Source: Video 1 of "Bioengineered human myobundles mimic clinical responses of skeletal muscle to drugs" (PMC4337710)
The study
The authors grow three-dimensional muscle tissues ("myobundles") from primary human myogenic cells obtained from muscle biopsies. The cells are cast in a fibrin/Matrigel hydrogel on a small frame, then switched to low-serum medium to differentiate into myofibers. The authors test the structure and function of the tissues and their responses to drugs.

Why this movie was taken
It is part of the basic description of the tissue early in differentiation, days after the switch to low-serum medium; exact age and donor are not stated. No electrical or chemical stimulus is mentioned. No fluorescent marker is mentioned either; it looks like ordinary transmitted-light imaging, so the orange-red colour should not be read as a reporter. The file opens with a text title card. Single view, two successive fields: 2 × 1.5 mm, then 0.8 × 0.6 mm, so a jump in magnification is an edit. Shown in real time, about 26 s; no printed clock or scale bar in the frames supplied.

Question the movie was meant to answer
Does the tissue show any movement without applied stimulation, and if so, where and with what timing?

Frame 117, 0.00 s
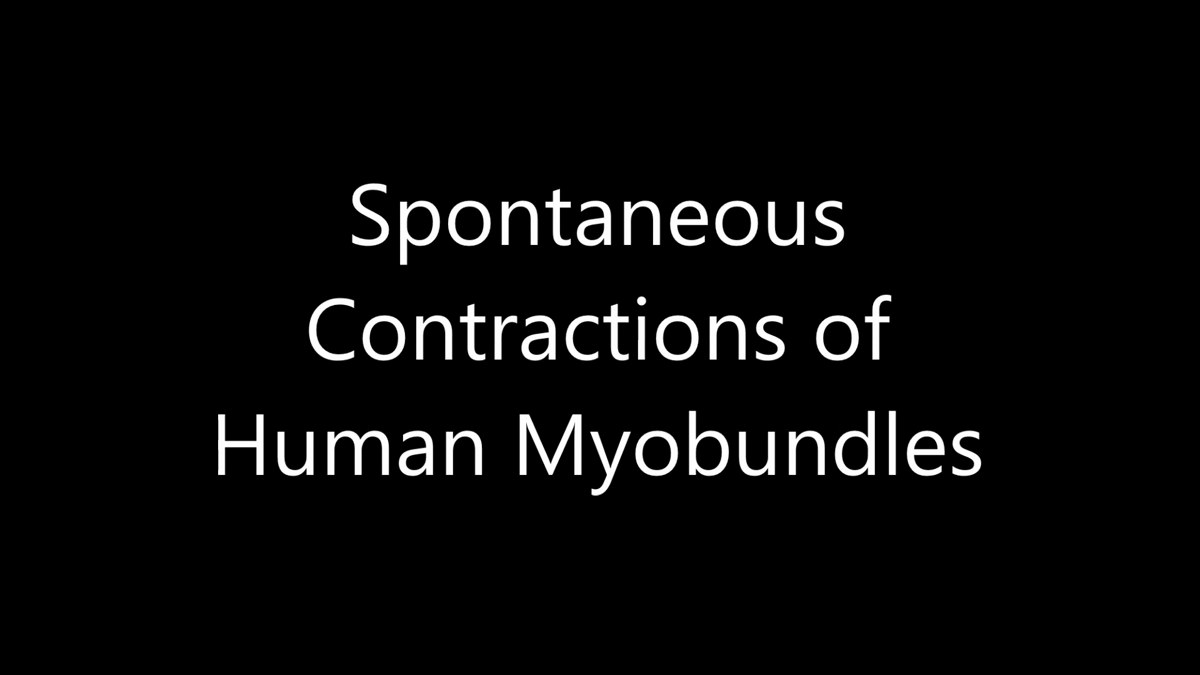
The system is a small engineered human skeletal muscle. Myogenic cells from biopsies, set in fibrin and Matrigel, leave the cell cycle once serum drops, align along the tension between their anchors and fuse into multinucleated myotubes that assemble sarcomeres. In mature muscle, a motor neuron's acetylcholine depolarises the fibre; the voltage sensor Cav1.1 opens ryanodine receptors, calcium leaves the sarcoplasmic reticulum and binds troponin, and myosin pulls on actin until SERCA pumps the calcium back.

This tissue has no described nerve supply and no stimulus is mentioned, so any twitch would have to start in the muscle cells themselves. In other cultured myotubes, spontaneous twitching comes from unstable membrane potential or spontaneous calcium release, and it shows that excitation, calcium release and sarcomeres already work together. The movie asks whether that happens here, and whether fibres fire singly or together. Mature fibres are electrically separate, so a shared rhythm would need coupling, perhaps residual gap junctions, or one fibre passively dragging its neighbours through the matrix.

The tissue's state cannot yet be judged: only a title card is shown, and its "spontaneous contractions" is the authors' description, still to be tested against the movement itself.

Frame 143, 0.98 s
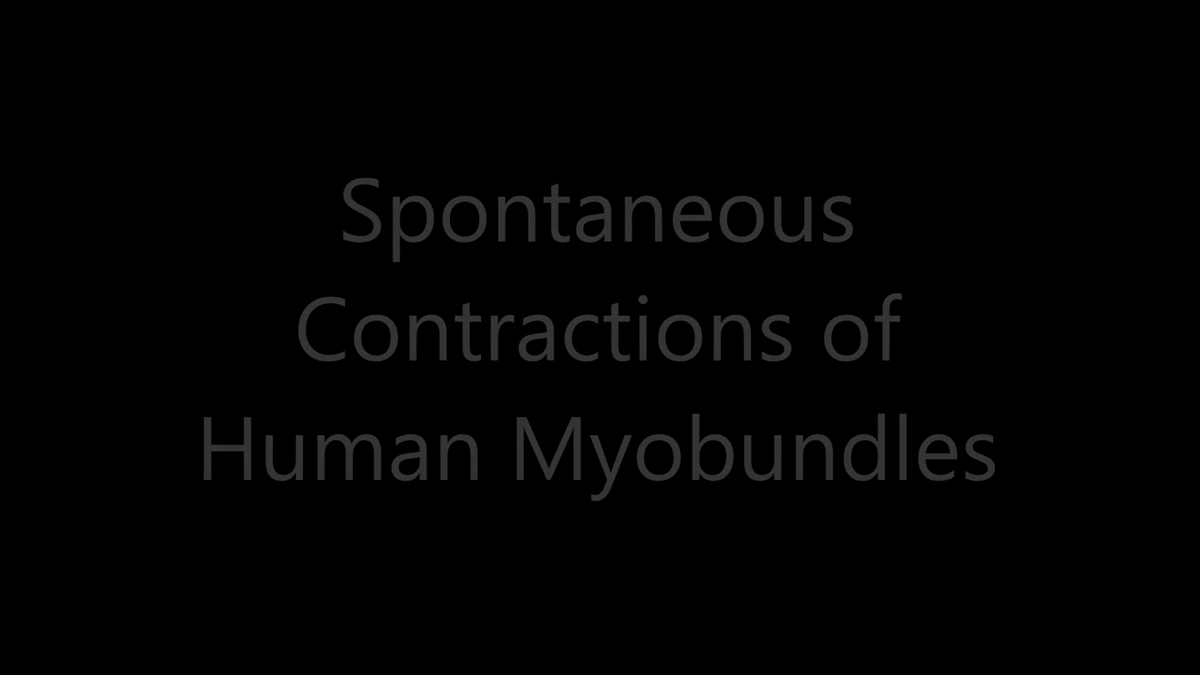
The myobundle is still not in view: the title card only fades over this first second, so nothing can be said yet about whether its fibres are resting or twitching. The observation of the tissue therefore starts after this point, and this second should not be counted as a quiet period when judging how often fibres fire.

When the tissue appears, active contraction should be recognisable by its time course. In other cultured skeletal muscle, a single twitch shortens the fibre within roughly a tenth of a second or so and relaxes somewhat more slowly as SERCA clears calcium, with displacement mainly along the fibre axis. Drift of the gel or stage would instead carry everything the same way without a rapid return.

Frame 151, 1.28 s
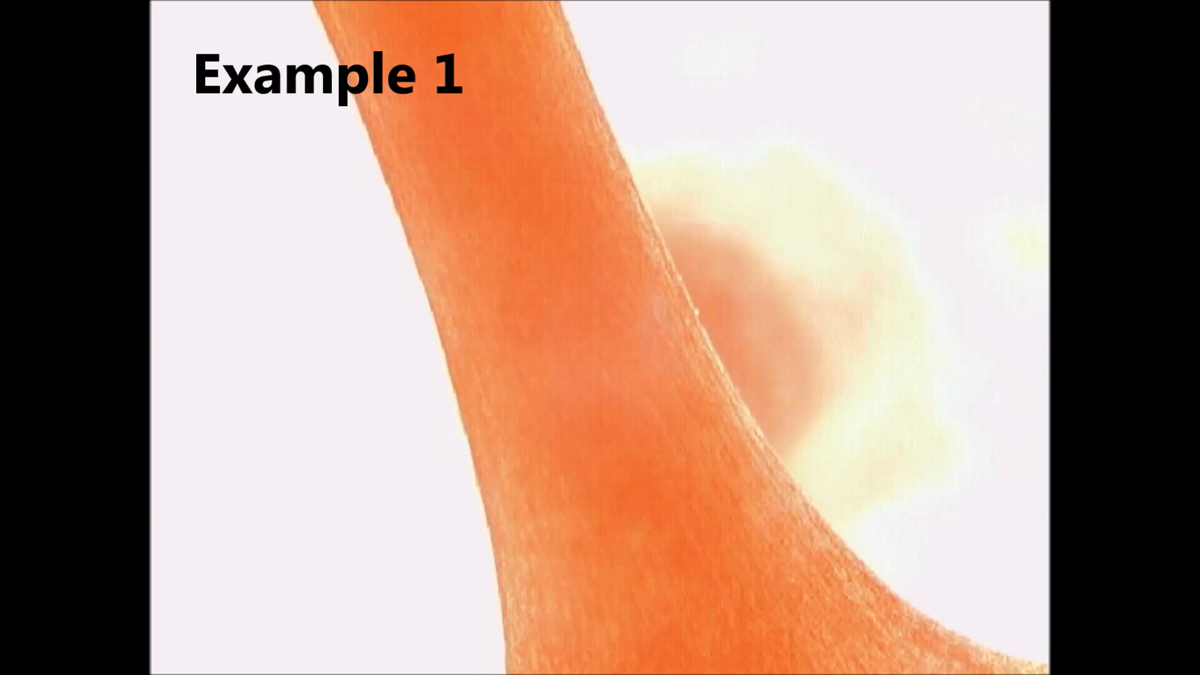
The myogenic cells have pulled their gel into a dense, taut cord, seen here for the first time. Its smooth edges, narrow middle (roughly half a millimetre across, judging from the stated field) and curved flare toward one end are the shape a cell-laden gel takes when cells haul on fibrin from within while the ends are held. The flare therefore probably leads to an anchor on the frame, just out of view. This steady traction, generated by non-muscle myosin in other cell-laden gels, is slow and distinct from a sarcomeric twitch.

Fine streaks run along the cord and follow its edges into the flare, consistent with myotubes aligned along the tension, so summed shortening would act lengthwise. Individual fibres and sarcomeres are not resolved at this thickness. The blurred mass beside the cord lies out of focus and cannot be identified.

One view of the tissue cannot show whether it is resting or mid-twitch; this serves as the reference position for later movement.

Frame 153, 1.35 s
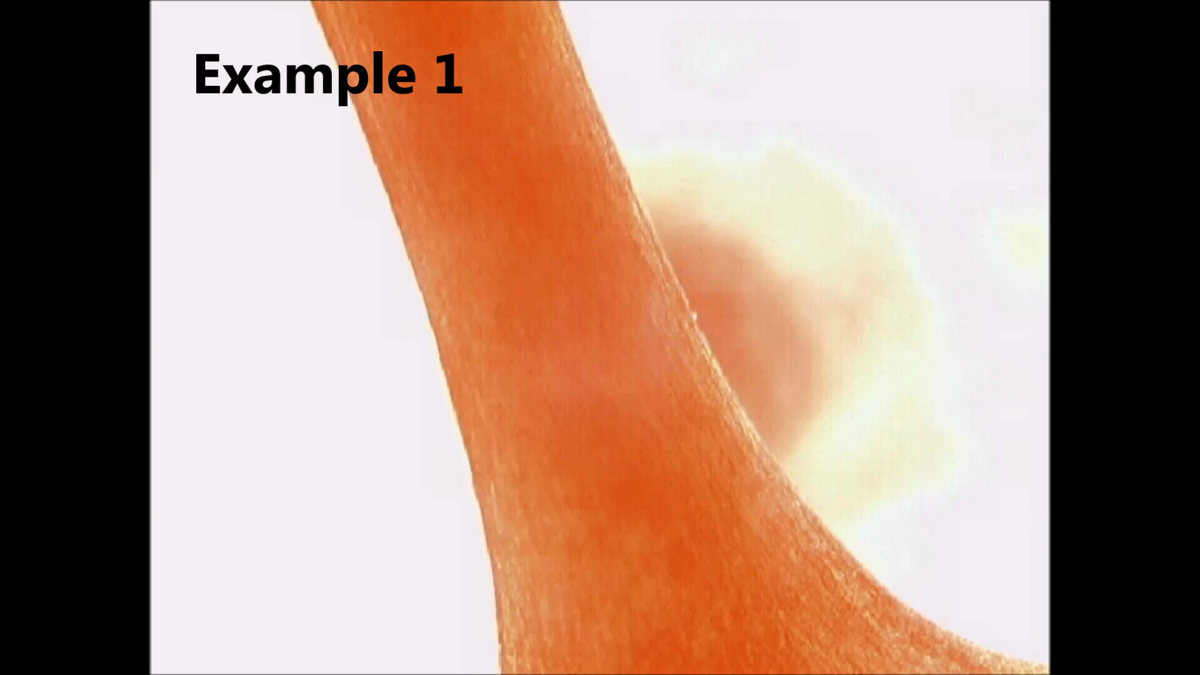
The myobundle is moving in its own right, probably in a twitch. Within about 70 ms, with the shift already present in the first half, a small bright landmark on the cord's edge moves roughly 10 µm, mainly toward the flare and slightly sideways. The opposite edge also shifts outward, more near the flare than at the narrow end. The out-of-focus mass beside it hardly moves, so stage drift is an unlikely cause.

This speed fits myosin pulling in calcium-activated sarcomeres and is much too fast for traction remodelling the gel. Because a whole stretch of cord is carried along, either many myotubes shortened nearly together or a stronger group, perhaps toward the flare, dragged the rest through the matrix; displacement alone cannot separate these. Relaxation from an earlier twitch is also possible, since the reference position may not have been rest, and no return has been seen. The cord's darkening is probably a fade-in or exposure change, not contraction.

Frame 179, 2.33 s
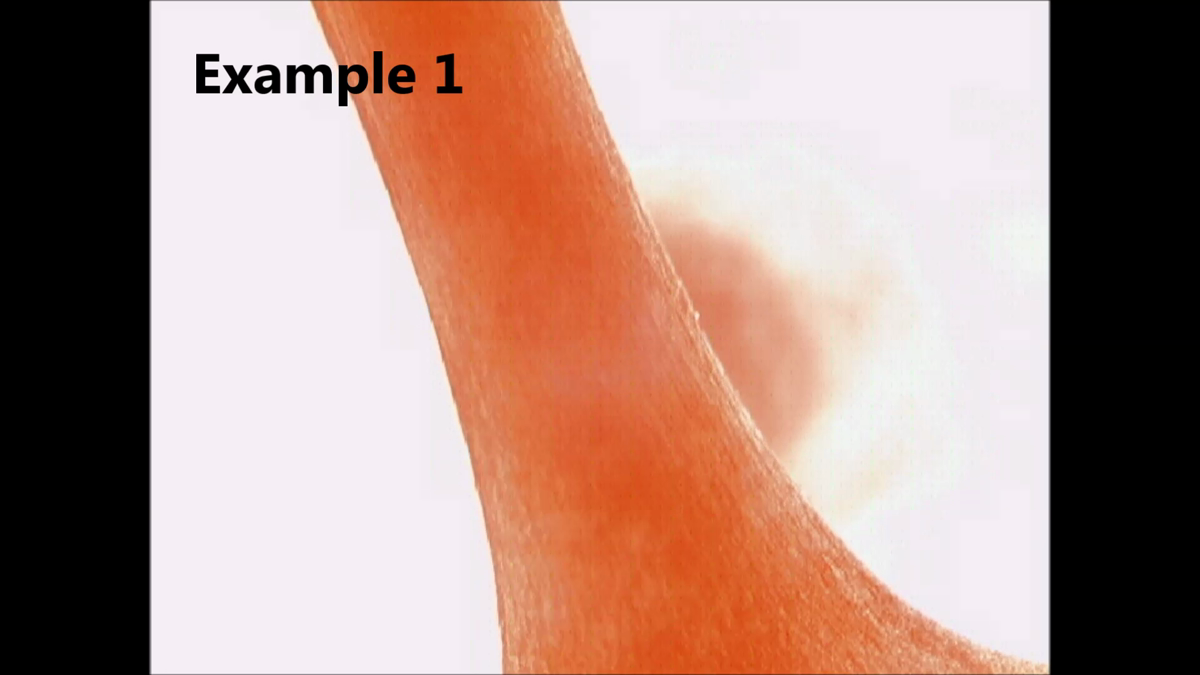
The myobundle twitches repeatedly with no stimulus described. The pull that began on arrival reaches its height at about 1.43-1.5 s and is released by about 1.7 s; a second pull peaks near 1.9 s and is released by about 2.2 s, and a third is starting as the interval ends. The edge landmark travels 10-20 µm lengthwise each time, so successive pulls come roughly half a second apart, while the mass behind stays put.

A full return twice within a second fits brief sarcomeric contraction and excludes remodelling or drift: calcium falls, cross-bridges detach, and the stretched matrix and anchored ends pull the cord back. Because the movement repeats toward the flare, that direction is probably the shortening phase, with the muscle between the narrow stretch and the anchor doing the pulling.

Both edges mostly move the same way with little change in width, so the cord is carried along as a unit. The accompanying sideways sway may mean that myotubes pull unevenly across it. Shared motion does not by itself tell synchronous firing from passive dragging.

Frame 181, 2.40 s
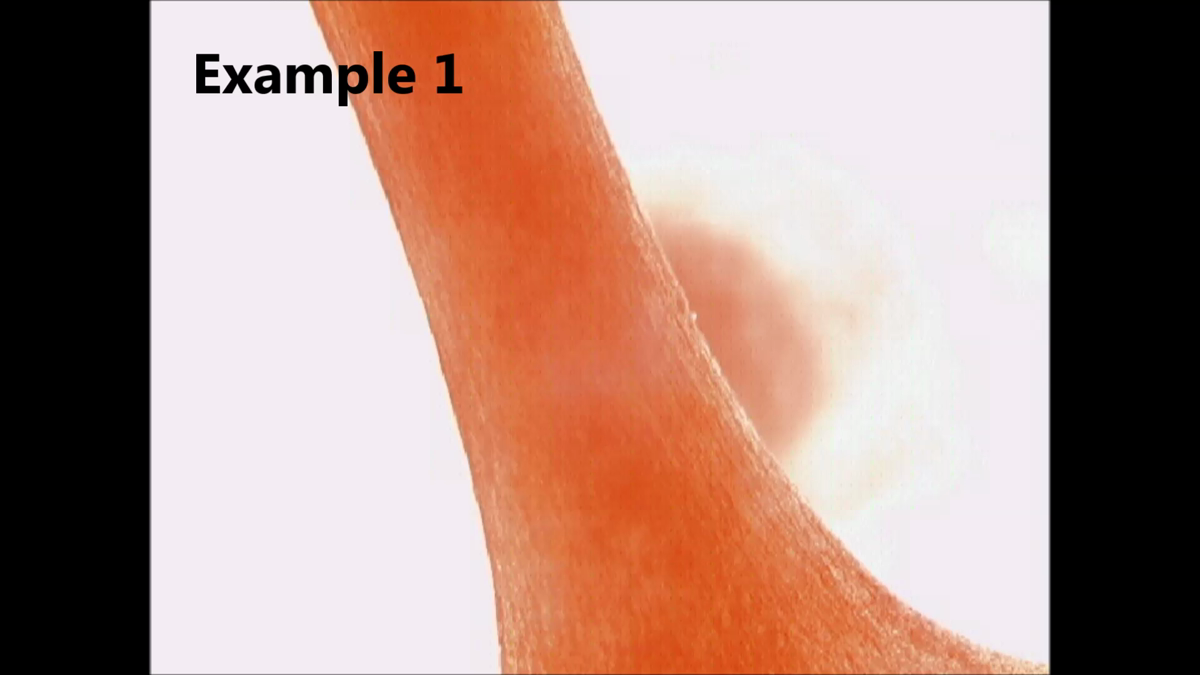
The myobundle reaches the height of its third pull. The whole cord swings away from the out-of-focus mass by roughly 5 µm while the edge landmark also moves about 5 µm further toward the flare. Both edges move together, so its width hardly changes, and the mass stays put. The displacement toward the flare is larger along the narrow stretch and fades into the flare, whose far edge barely moves lengthwise. That is what shortening between the narrow stretch and a nearby anchor would give: tissue next to the anchor is held, and tissue farther away is drawn toward it.

Movement this quick fits a sarcomeric twitch. The direction, flareward and away from the mass, is the same as in the first fast shift, so this is more likely the pull than the elastic recoil after one. The even sway of both edges shows mechanical coupling through the gel but does not require every myotube to fire together; a few strongly active fibres could carry the rest.

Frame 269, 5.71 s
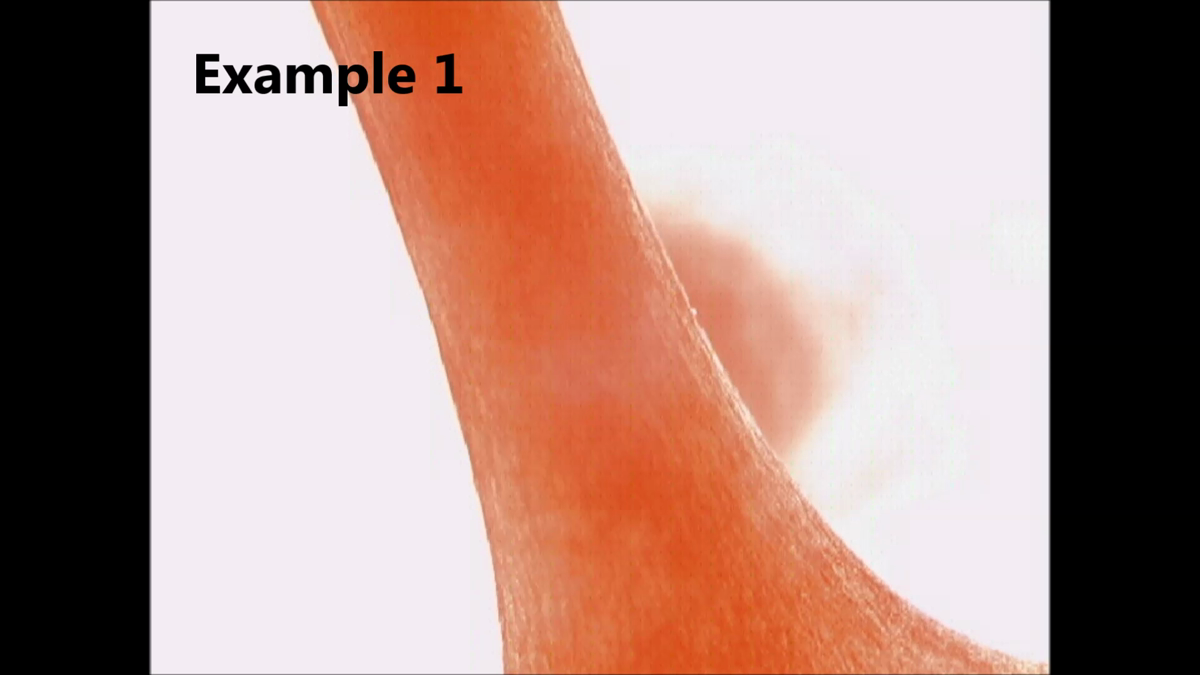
The myobundle twitches about twice a second throughout these three seconds, with no progressive shortening or narrowing. Six pulls toward the flare peak near 2.9, 3.4, 4.05, 4.45, 5.0 and 5.5 s. Each carries the edge landmark 10-20 µm lengthwise and is followed by a full return, while the out-of-focus mass stays still. Successive peaks are about 0.5 s apart, with some irregularity, so the activity is rhythmic.

Such a rhythm in muscle with no nerve described suggests pacemaker-like excitability in the myotubes: an unstable membrane potential or cycling calcium release that recovers over about half a second. In other engineered human myobundles, unstimulated contraction had a dominant frequency of about 1.2 Hz, with wide variation (PMC9282836), so this rate is fast but of the same order.

The lengthwise movement fits pull along aligned myotubes. If both ends are firmly held, identical shortening everywhere would mostly raise tension and move little. Travel toward the flare therefore suggests that the stretch near the anchor shortens more strongly than the rest; a yielding far end could do the same.

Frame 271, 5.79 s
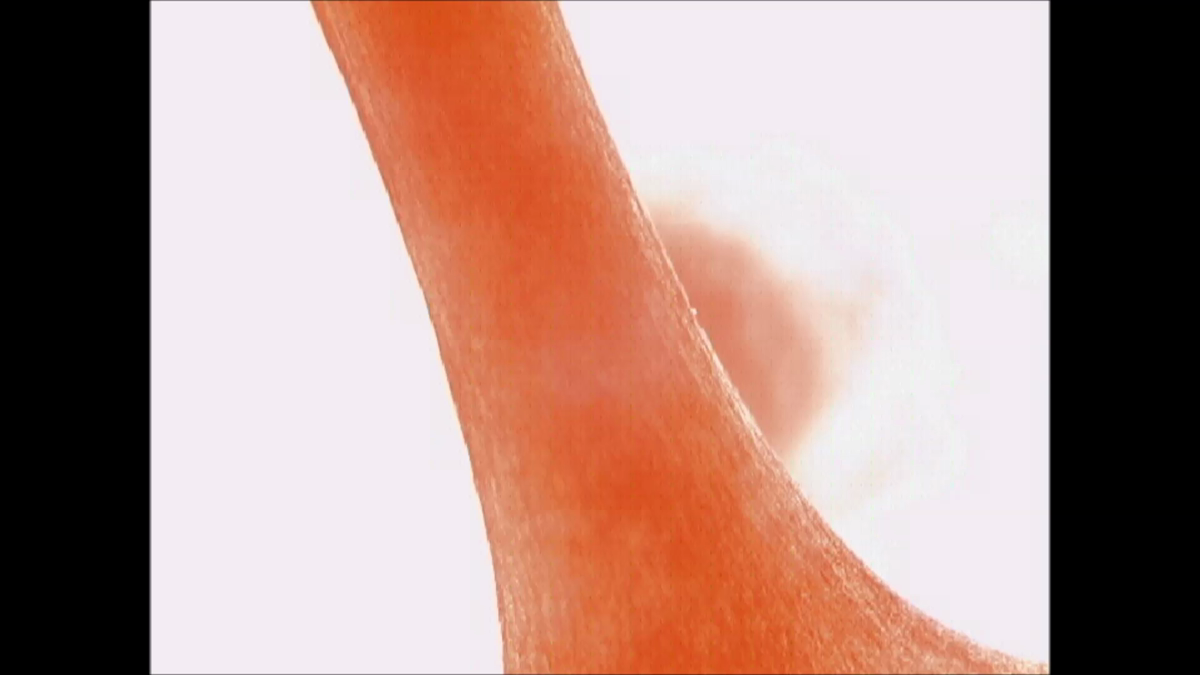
The myobundle shows no movement over these 80 ms: the edge landmark, both sides of the cord and the flare hold their positions, and only the text label disappears. The tissue image appears to be a near-repeat of the one before, so this brief stillness is probably not a measured pause.

Even if the tissue really was still, 80 ms is short beside the half second that separates one pull from the next. The cord lies between the release of the last pull and the next one, when most myotubes would have low calcium and few attached cross-bridges and the tension in the gel would set its shape. Nothing here shows that the rhythm has stopped.

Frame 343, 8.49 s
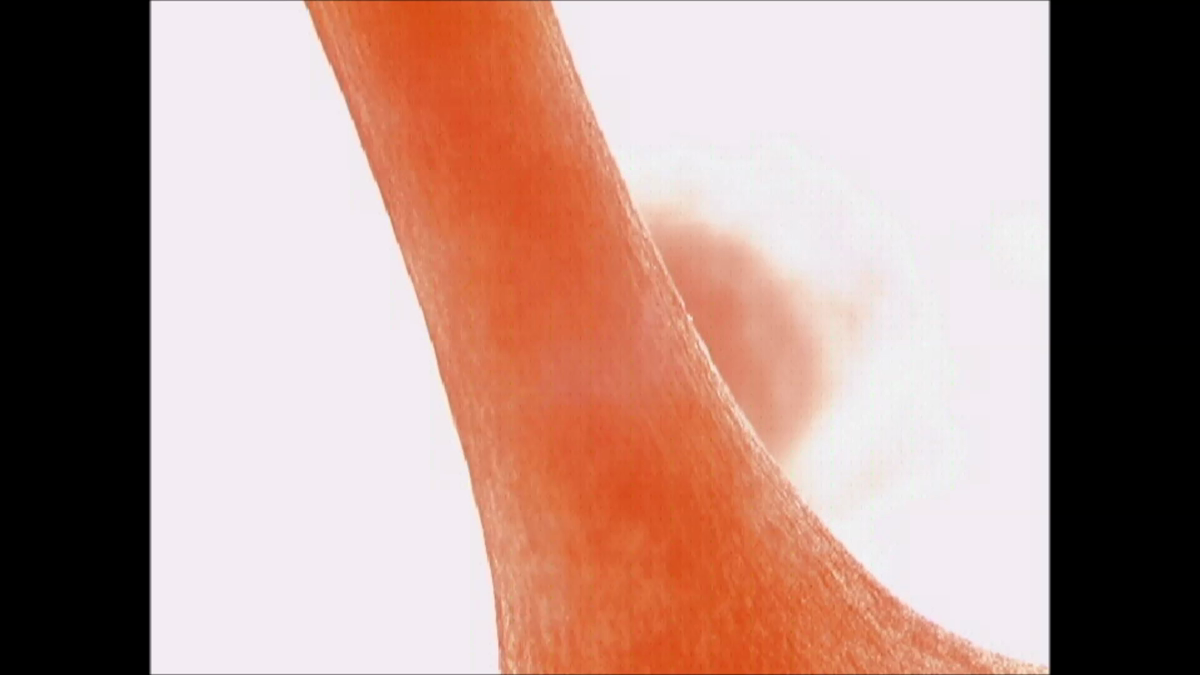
The myobundle keeps its rhythm, with pulls toward the flare peaking near 6.0, 6.5, 7.0, 7.5 and 8.0 s and a further one under way at 8.5 s. Each moves the edge landmark roughly 10-20 µm lengthwise and then lets it return, while the out-of-focus mass stays put and the cord's width is unchanged. Peaks remain about half a second apart, so the rate neither slows nor speeds up visibly.

The lengthwise and sideways movements are parts of one repeated path. In the clearest pulls the cord first swings away from the mass by several micrometres, reaches its furthest point toward the flare within about a tenth of a second, and swings back toward the mass as it relaxes. A similar path from beat to beat is what the same groups of myotubes would produce if they fired in a consistent order or pulled unevenly across the cord each time. Elastic recoil of a cord held at one end could also shape the loop.

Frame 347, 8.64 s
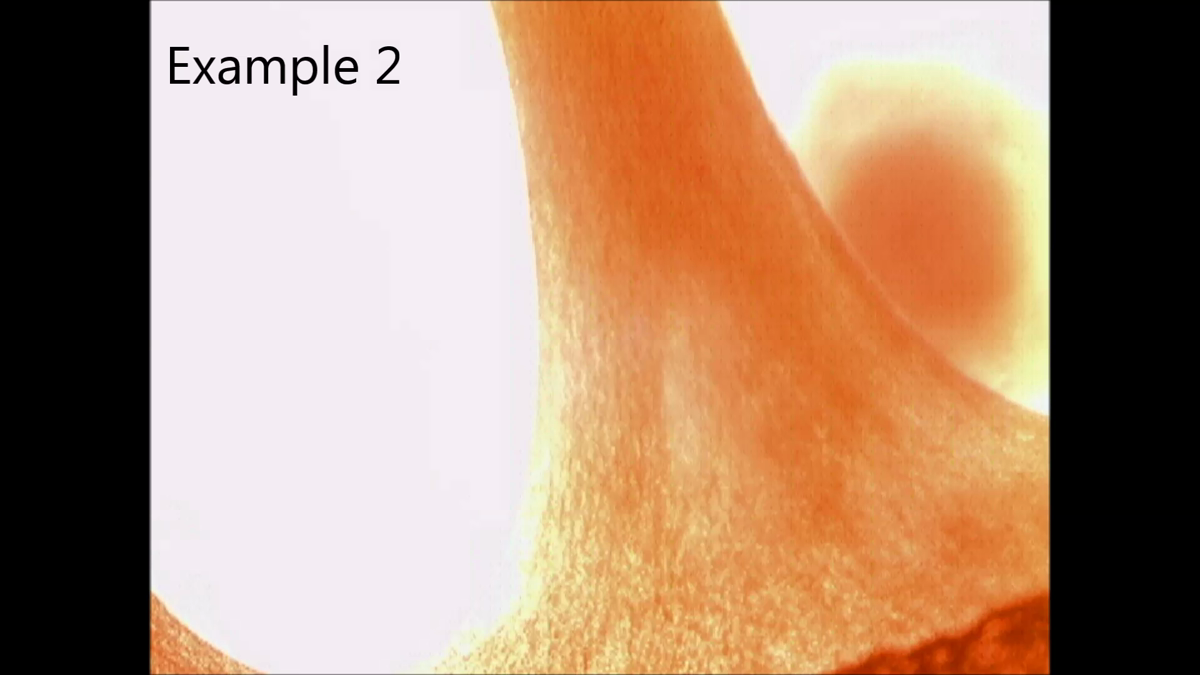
A second myobundle, or another stretch of the same one, now comes into view through an edit labelled "Example 2", so the large jump is not a contraction and the earlier swings cannot be continued into it. The cord is about as wide across the view as before, so the magnification has probably not changed.

This view shows more of how the muscle transmits force. Fine streaks run lengthwise in the cord, then give way to a speckled, less ordered texture where the tissue fans out around a rounded opening and meets a coarse, dark material, probably the frame. Gel tension is directed along the cord but spreads near an anchor, so myotubes there are probably less aligned and would pull less effectively lengthwise. This supports the anchor inferred at the flare, provided both views show the same construct design.

No twitch can be claimed yet: the edges shift only a few micrometres while the exposure is changing. This is the new reference position, not necessarily rest.

